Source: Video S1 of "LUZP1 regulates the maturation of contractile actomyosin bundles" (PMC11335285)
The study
The authors study LUZP1, a leucine zipper protein, and its relation to actin and myosin II stress fibers in cultured human osteosarcoma (U2OS) cells, comparing wild-type cells with cells in which LUZP1 was knocked out by CRISPR.

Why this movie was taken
It is the wild-type reference for a companion movie of a knockout cell. The cell expresses GFP-actin (green, marks actin) and sits on fibronectin-coated glass. Single panel, one confocal focal plane (Zeiss LSM 880 with Airyscan), 37 °C. The paper describes transverse arcs (thin, curved bundles not attached to focal adhesions), dorsal stress fibers (attached at one end) and ventral stress fibers (thick, attached at both ends). The legend states 200 frames, 5 s apart; this file has about 100, so the real interval per frame is uncertain. No clock or scale bar is seen.

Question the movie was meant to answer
How do the transverse arcs behave over time in a wild-type cell?

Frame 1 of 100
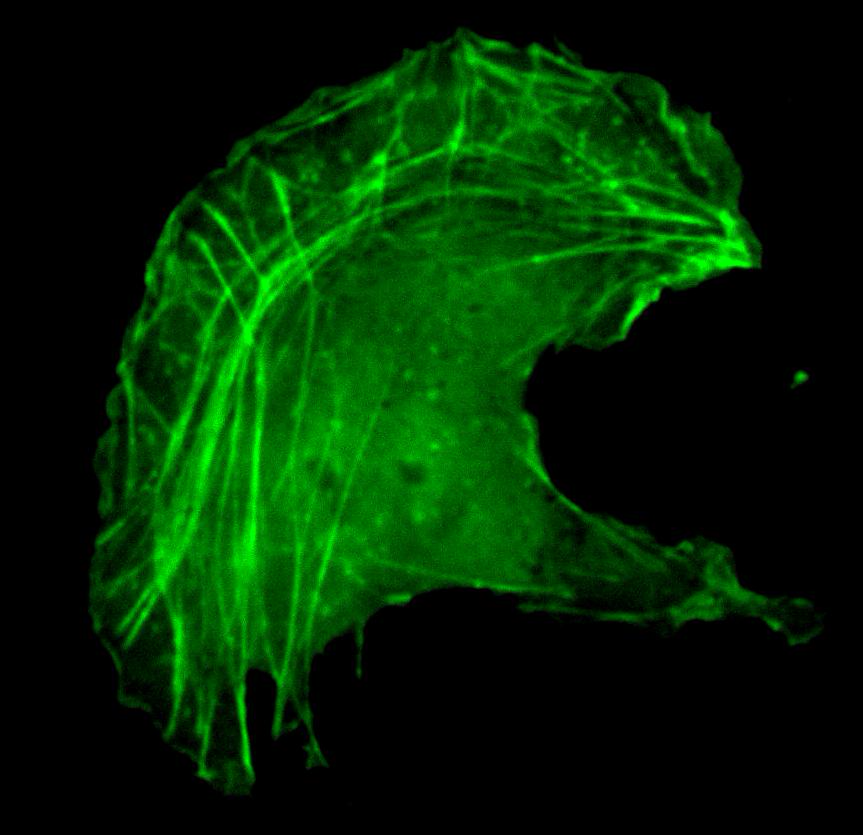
This U2OS cell is polarised for migration and builds its contractile actin network at the front. GFP-actin outlines a broad convex lamella with a thin ruffled rim, opposite a concave rear with a drawn-out tail that is probably still adherent. In U2OS cells generally, dorsal fibers elongate from focal adhesions by formin-driven assembly, while transverse arcs form behind the lamellipodium from short actin filaments and myosin II. The arcs couple to dorsal fibers, flow toward the nucleus, and fuse and align into thick ventral fibers under tension. LUZP1 is being studied for its relation to these actomyosin bundles, and this probably wild-type cell sets the reference for how arcs move and merge.

All stages already seem present. Short, roughly radial dorsal fibers run inward from near the front edge and meet curved bundles at bright junctions, as expected if arcs pull on them. Thinner arcs lie in the lamella, and deeper ones converge into thick bundles along one flank and into the pointed lateral corner, where the dense actin suggests strong adhesion. Many of these thick bundles are probably ventral fibers, but adhesions and myosin are unlabelled, so fiber classes rest on shape and position. Flow and fusion cannot be judged from one frame.

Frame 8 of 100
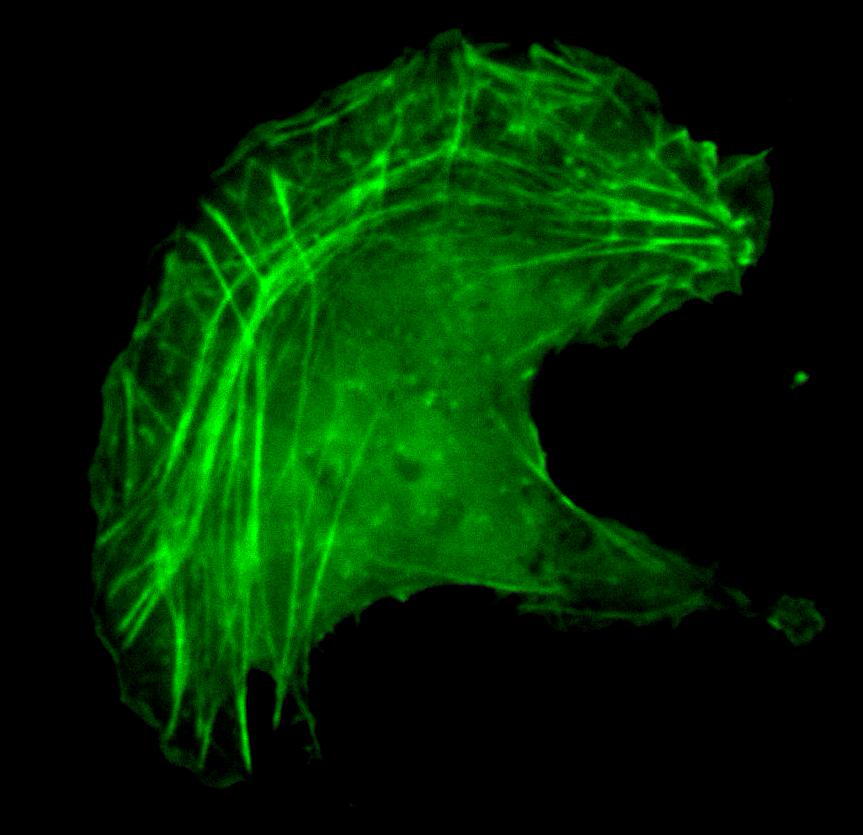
The cell's transverse arcs are already flowing inward while its edge remodels faster still, as expected if branched-actin assembly drives the rim and myosin II pulls on crosslinked arcs. Beyond the long dorsal fiber, strands fanning toward the lateral corner move about one bundle width toward the cell centre, while on the flank side the main bundle moves only about a quarter of a width. The short dorsal tips stay fixed, so the arcs move relative to their anchors, not with the whole cell. The thick flank bundles hardly move, and fusion is not yet clear.

At the lateral corner, a thin, GFP-actin-poor sheet pushes beyond the fiber tips. The bright ruffle on the concave side spreads into a flat lamella, and later the front-side edge beside the corner folds into new ruffles. The dense actin at the corner opens into separate fiber ends with small bright spots, perhaps because overlying ruffle actin cleared or adhesions are being rearranged.

The tail's neck loses actin and thins to a faint strand while its tip stays put, so the tip probably still adheres as the cell body pulls away. Part of the neck could also have left the focal plane.

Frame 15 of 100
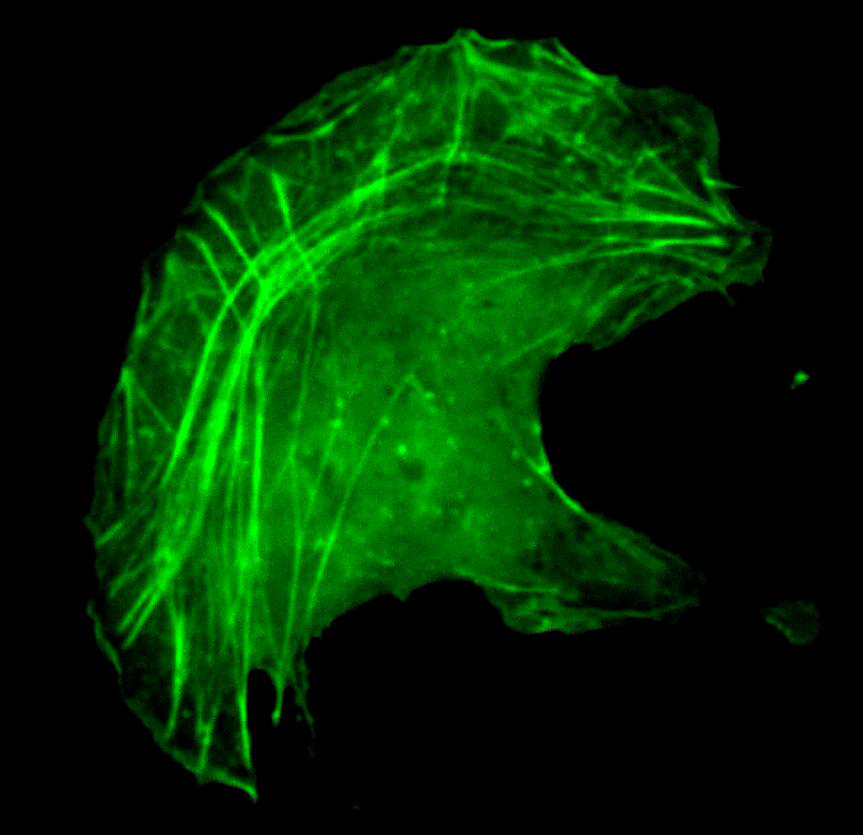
The arc system keeps flowing inward while the edge recycles. Where it meets the long dorsal fiber, the main bundle moves about half a bundle width toward the cell centre, and inner strands toward the lateral corner move slightly more. Dorsal tips stay fixed, so the arcs slip relative to their anchors; clear fusion is not yet seen. Behind the front rim, a short curved bundle brightens and moves inward by nearly one width, as expected for an arc gathering actin from the lamella. The rim beyond it advances modestly.

At the lateral corner, the thin sheet collapses back toward the fiber tips, leaving spikes that are probably retraction remnants. A smooth lamella with little GFP-actin bundling then spreads quickly from the front edge beside it, suggesting that branched-actin assembly has shifted to a neighbouring site. The tail also puts out a small ruffle on its flank. A thin fiber in the cell centre becomes traceable to a bend, by growth or by entering focus.

The last visible strand to the tail tip disappears, and the tip stays behind. This supports continued adhesion and probable severing, though an unseen tether could remain.

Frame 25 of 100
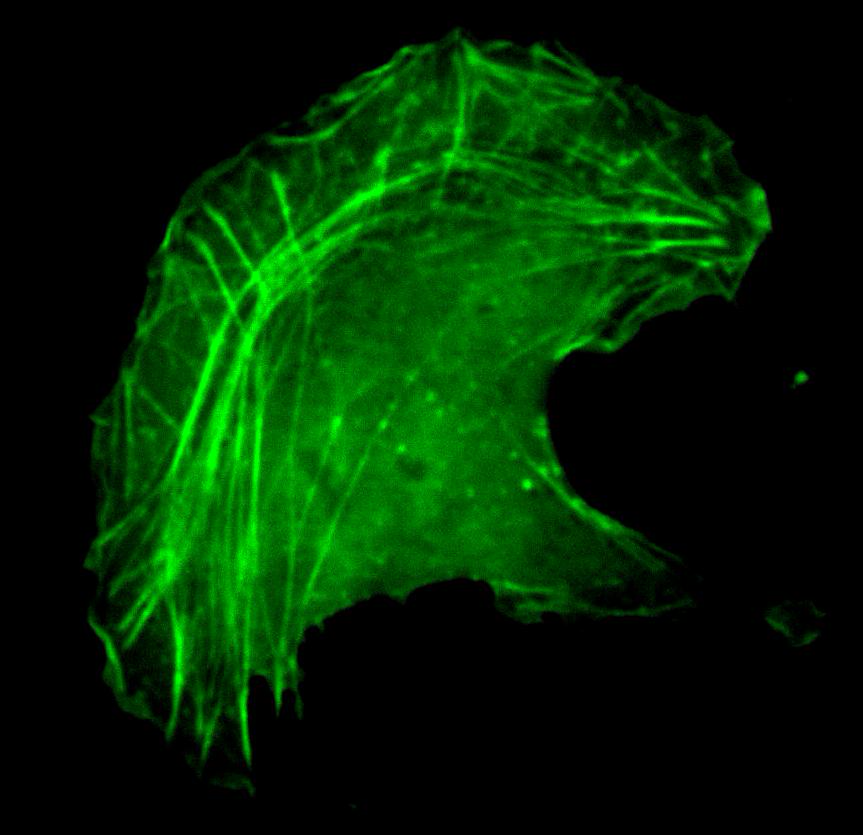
The arc system now shows clear inward flow and the start of merging. The main bundle moves about one bundle width toward the cell centre along the long dorsal fiber. Near the flank junctions, the outer arc strand slides inward by a similar amount and closes on the inner bundle, as expected if myosin II pulls neighbouring arcs together. The innermost strand also moves inward as it fades, so it may be disassembling or leaving focus. Dorsal tips hold position, so this is flow against fixed anchors. The curved bundle behind the front rim slows but still edges inward, while a fine strand in the lamella outside the main bundle also flows in.

At the lateral corner, the lamella slides down and around the tips as its original front flattens, so branched-actin assembly is probably moving sideways. Once this sheet caps the corner, its rim thickens into a GFP-actin-rich ruffle, as expected if the rim lifts or folds. The thick fiber ends beneath barely move, consistent with firm adhesions.

The tail's flank ruffle collapses while the actin bundle along the concave edge becomes clearer, probably bearing tension. The detached tip stays put but changes shape, so it may retain active actin.

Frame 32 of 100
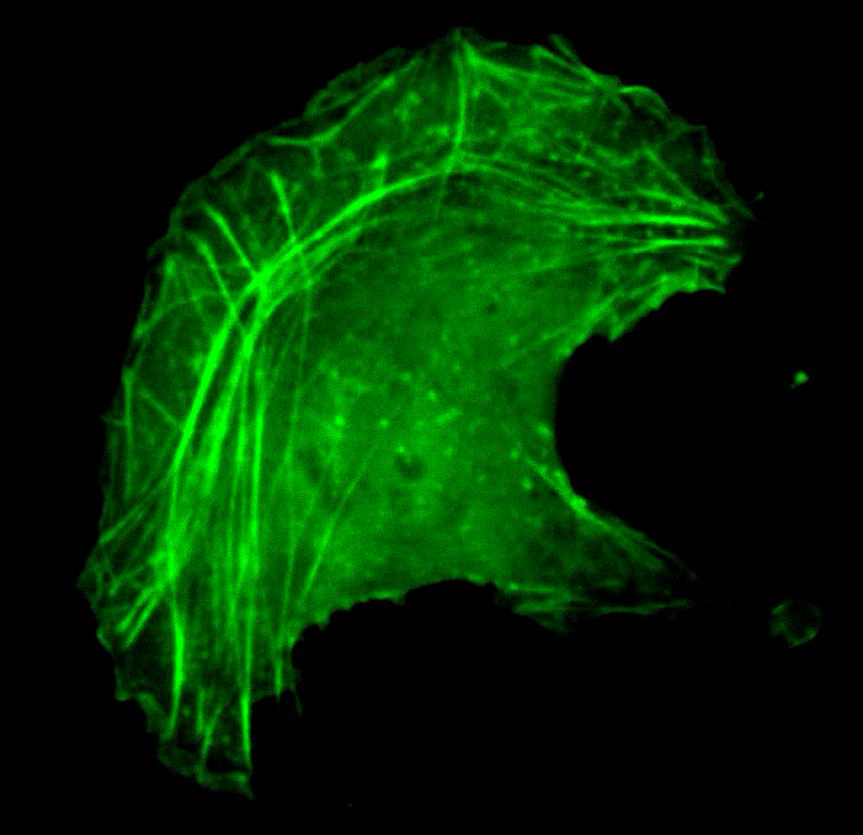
The arc system tightens while it keeps flowing inward. Between the dorsal fiber junctions at the front, several loosely spaced arc strands close into one narrower, denser bundle, which moves a further half to two-thirds of a bundle width toward the cell centre. Myosin II pulling and crosslinking would explain this, and arc fusion during inward flow is known in U2OS cells [PMC4714978]; weak inner strands may also have disassembled or left focus. The outer strand keeps closing on the inner one at the flank junction, but the two bundles stay separate farther along the flank. Dorsal tips hold, so the anchors do not follow the arcs.

At the lateral corner, the capping sheet collapses to near the fiber tips and leaves a small actin remnant outside. On its concave side, the edge briefly folds into a GFP-actin-rich ruffle that then disperses as the margin draws in. The thick fiber tips do not retreat, so their adhesions probably hold. At the opposite end, a ruffle intensifies and then fades as that edge withdraws around equally stable fibers.

The thin central fiber loses its inner stretch, which suggests a weakly loaded or out-of-focus bundle. The detached tail tip rounds up.

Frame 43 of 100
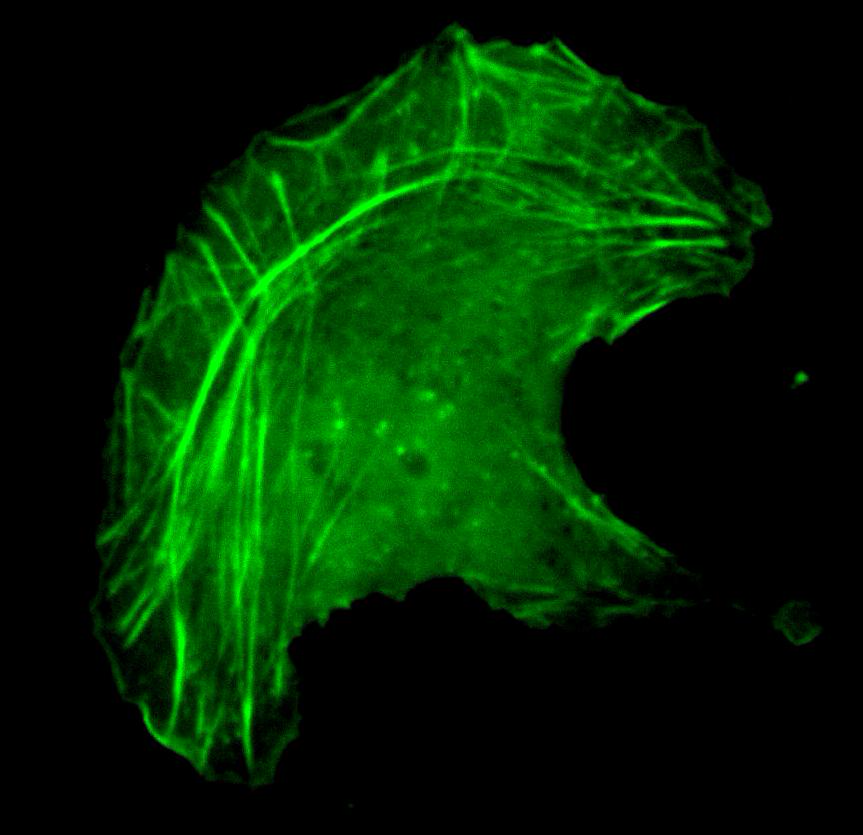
The arc system carries a new arc inward behind the consolidating main bundle. Along the front shoulder, paired strands tighten into one smooth, dense bundle, as expected if myosin II pulls and crosslinks arcs into register. Near the long dorsal fiber, this bundle moves nearly one bundle width toward the cell centre, continuing the earlier flow. Outside it, a thin curved strand flows in from the lamella at the same or a slightly faster pace and becomes distinct, so it is a newer arc, not material left behind. At the flank junction the outer strand merges with the inner bundle into one band, although the two remain separate farther along the flank. Dorsal tips stay fixed.

The front rim draws back toward the dorsal tips, so protrusion there is not keeping pace with retraction. Small sheets still spread, collapse and re-form at the lateral corner. Its concave margin spreads, then tightens into a GFP-actin-rich edge.

Faint actin reappears between tail and tip, so the earlier suggestion of severing is less certain; a thin tether may persist.

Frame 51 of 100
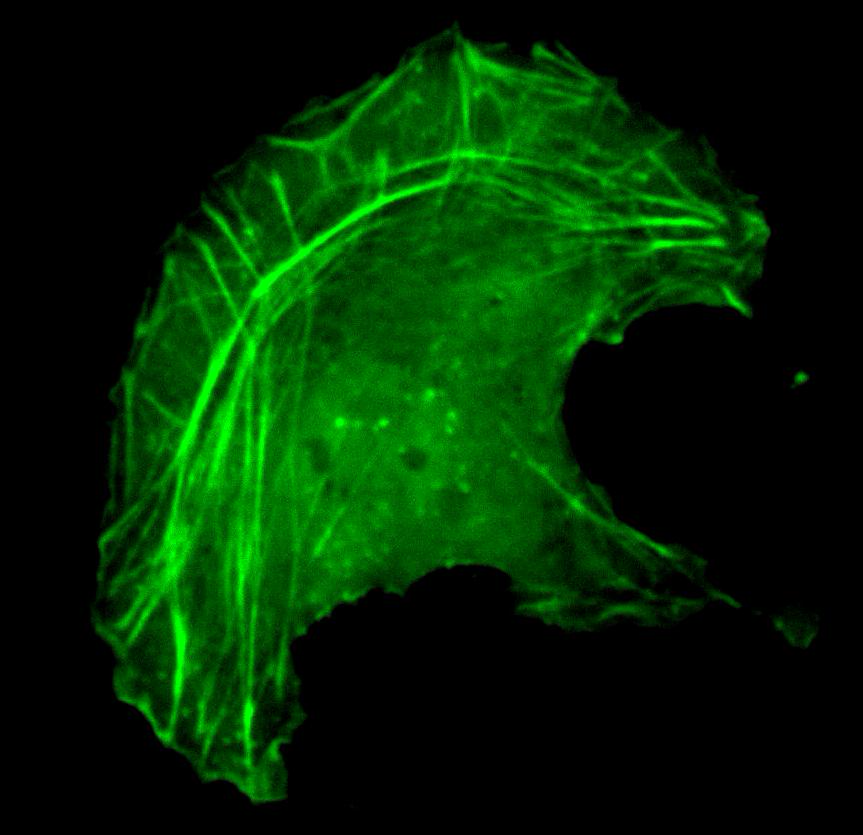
The newer arc matures as it flows inward. The thin outer strand becomes a dense, continuous arc across the long dorsal fiber and toward the lateral corner, probably by recruiting actin or merging with fine lamellar neighbours. It and the older bundle both move about half a bundle width toward the cell centre, so the gap between them barely changes and they do not fuse. The older bundle stays strong on its flank side; beyond the crossing it spreads into the same fan of fine strands as before, so its tension is probably shared among several branches there. Dorsal tips hold.

At the lateral corner, a sheet spreads, folds into a GFP-actin-rich ruffle and quickly collapses onto the stable fiber tips. The opposite end repeats this with a smaller sheet.

The rear margin retracts beside the tail. A fine actin strand now reaches toward the tip, which draws into a point facing the cell, so a surviving tether under tension now looks more likely than severing.

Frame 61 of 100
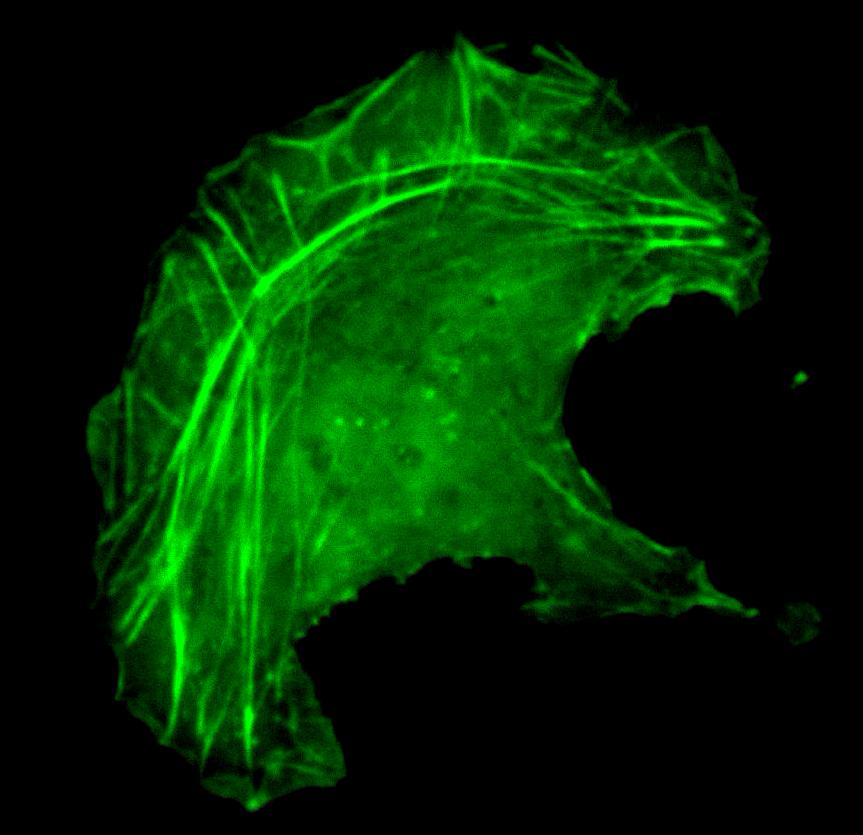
Inward flow slows across the arc system. The outer arc and older bundle each move less than half a bundle width toward the cell centre near the long dorsal fiber, keeping nearly the same gap, and the flank bundles almost stop. The outer arc keeps gaining actin and becomes traceable further along the flank side, past the short dorsal fiber, as expected if it recruits or aligns neighbouring filaments. Denser bundles may meet more resistance from their anchors, but this movie cannot show force.

The front rim beside the long dorsal fiber pulls back, leaving thin actin spikes that are probably still adherent. Protrusion shifts elsewhere: sheets spread at the opposite end and, late on, at the outer flank, while the lateral corner's concave margin spreads, folds into a dense ruffle and fades. Inside that margin, a faint oblique fiber appears between the rear notch and the thick corner fibers, perhaps a new tension-bearing bundle.

The tail's ruffles draw into an actin-rich spike. Its link to the tip is no longer visible and the tip rounds, suggesting lost tension and weakening the surviving-tether reading.

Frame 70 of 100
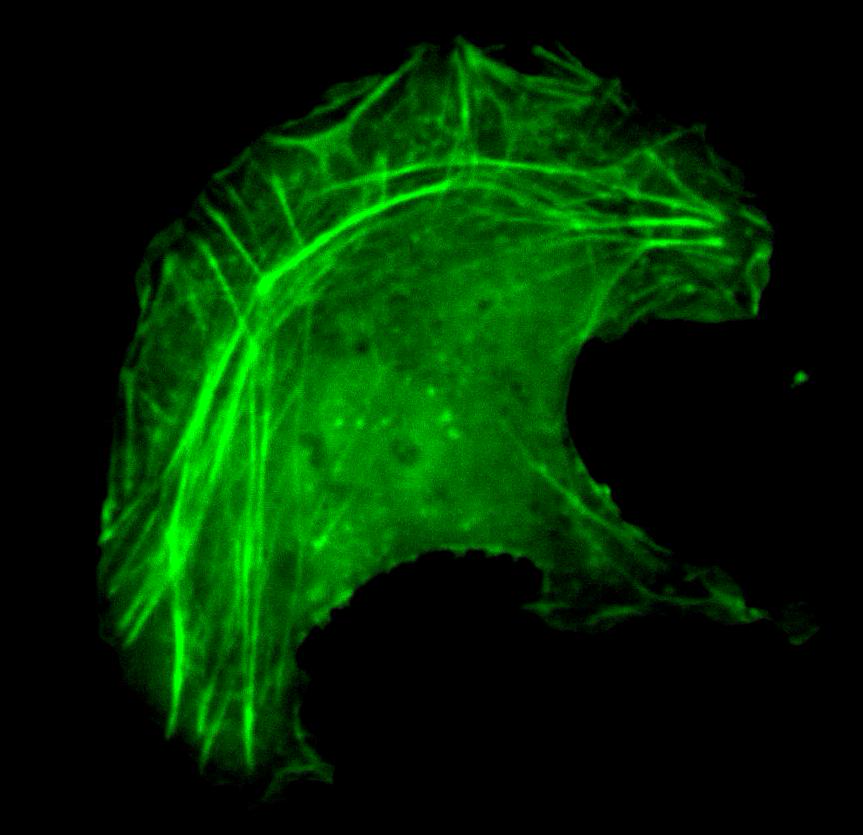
Arc flow nearly pauses while the cell moves protrusion around its edge. The outer arc and older bundle shift hardly at all along the long dorsal fiber and stay separate, and beyond it the older bundle still opens into a fan of strands reaching the thick fiber ends. Contraction may now be balanced by the anchors, or lamellar supply may have dropped; neither is reported here. The flank junctions and dorsal tips hold.

The outer-flank sheet folds first at its front-side end. The GFP-actin-rich fold then travels along the edge away from the front as the sheet withdraws, and a small new sheet appears behind it. At the opposite end, the sheet collapses to remnants around stable fiber tips, though part may have left focus. The lateral corner's concave margin instead spreads, leaving a curved strand at what was probably its former tense edge. Deeper in, the oblique fiber strengthens into a clear bundle joining the thick corner fibers, so it arises inside the cell and not from this margin.

The tail's end ruffles toward the tip, which loses its round shape and lies almost against it. Renewed contact is possible, but a tether remains unproven.

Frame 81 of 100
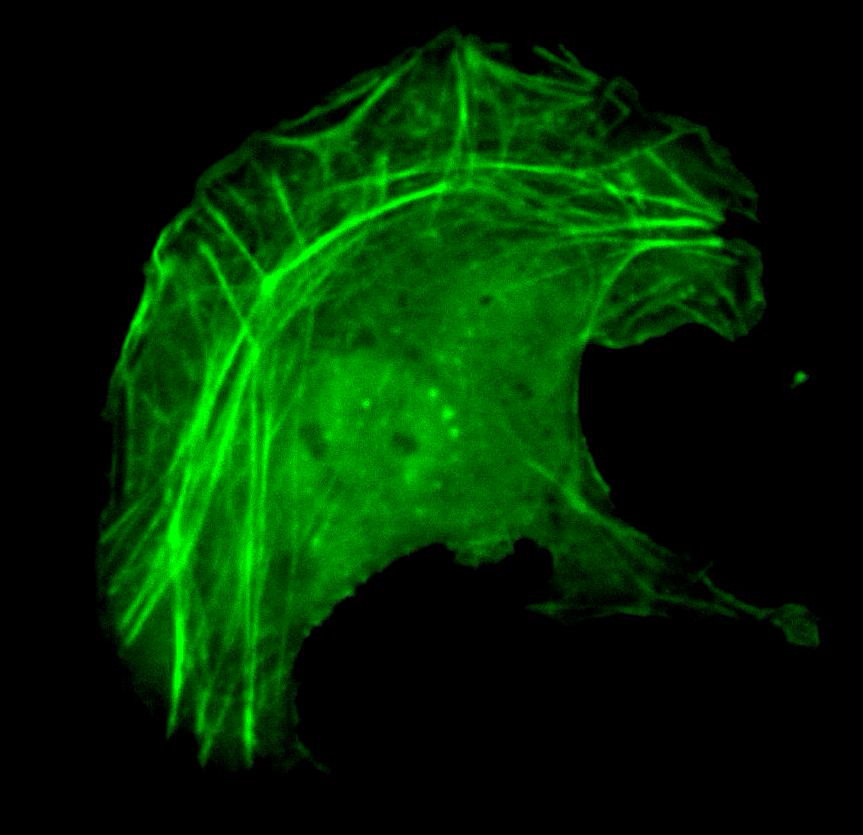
The arc system still flows slowly and its strands do not fuse. The main flank junction slips about half a bundle width toward the cell centre while its dorsal fiber tip stays fixed, as expected if myosin II pulls arcs against anchored fibers. Across the long dorsal fiber, the outer arc moves about half a width and the older bundle less. Toward the lateral corner, a short, kinked strand now links the outer arc with the thick corner fibers, while the older bundle's fan looks more like a mesh. New connections between arcs or local disassembly could cause this; a small focus change could contribute.

The corner's ruffle brightens briefly, then its sheet collapses and exposes the stable fiber tips. New sheets spread on both sides, leaving a notch at the tips. At the outer flank, the edge first spreads smoothly, then folds abruptly into a GFP-actin-rich ruffle.

The tail's ruffled end advances, touches the tip and narrows into a strand that visibly joins it. This suggests renewed contact, although an earlier unseen tether is not excluded.

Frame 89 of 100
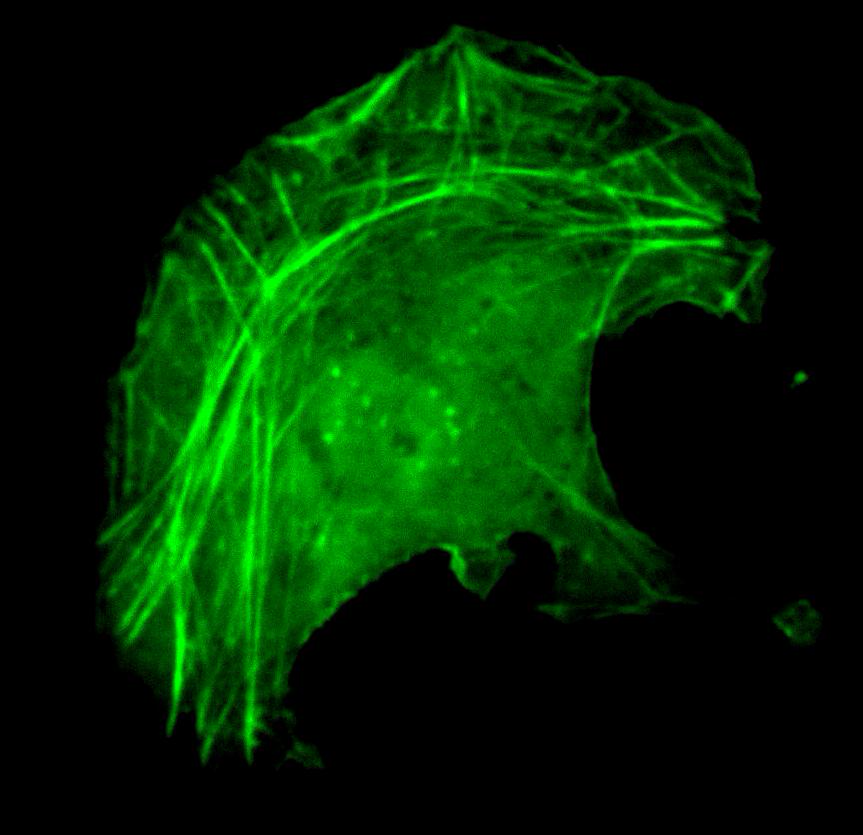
Inward arc flow picks up again. Where they meet the long dorsal fiber, the outer arc and older bundle each move roughly half a bundle width or more toward the cell centre, with the outer arc slightly faster, so the gap narrows but the two stay separate. The flank junction shifts less, and dorsal tips hold. Fine transverse strands also become visible in the lamella between the front rim and the outer arc, crossing the long dorsal fiber; they may be new arcs forming, although a focus change could also reveal them.

At the outer flank, the ruffle fades while a compact GFP-actin-rich fold moves along the edge onto the front, opposite to the earlier fold. It then disperses, leaving the dorsal tips exposed near the rim. Beyond the long dorsal fiber, a smooth lamella fills the margin toward the corner, so branched-actin assembly probably resumes there. The lateral corner's concave margin instead folds and withdraws.

The tail's strand thins into beads and then breaks, and its end shortens while the tip stays put and rounds. Rupture under tension is likely, though an actin-poor membrane tether could persist. Beside the tail, a small new sheet spreads and its flank ruffles.

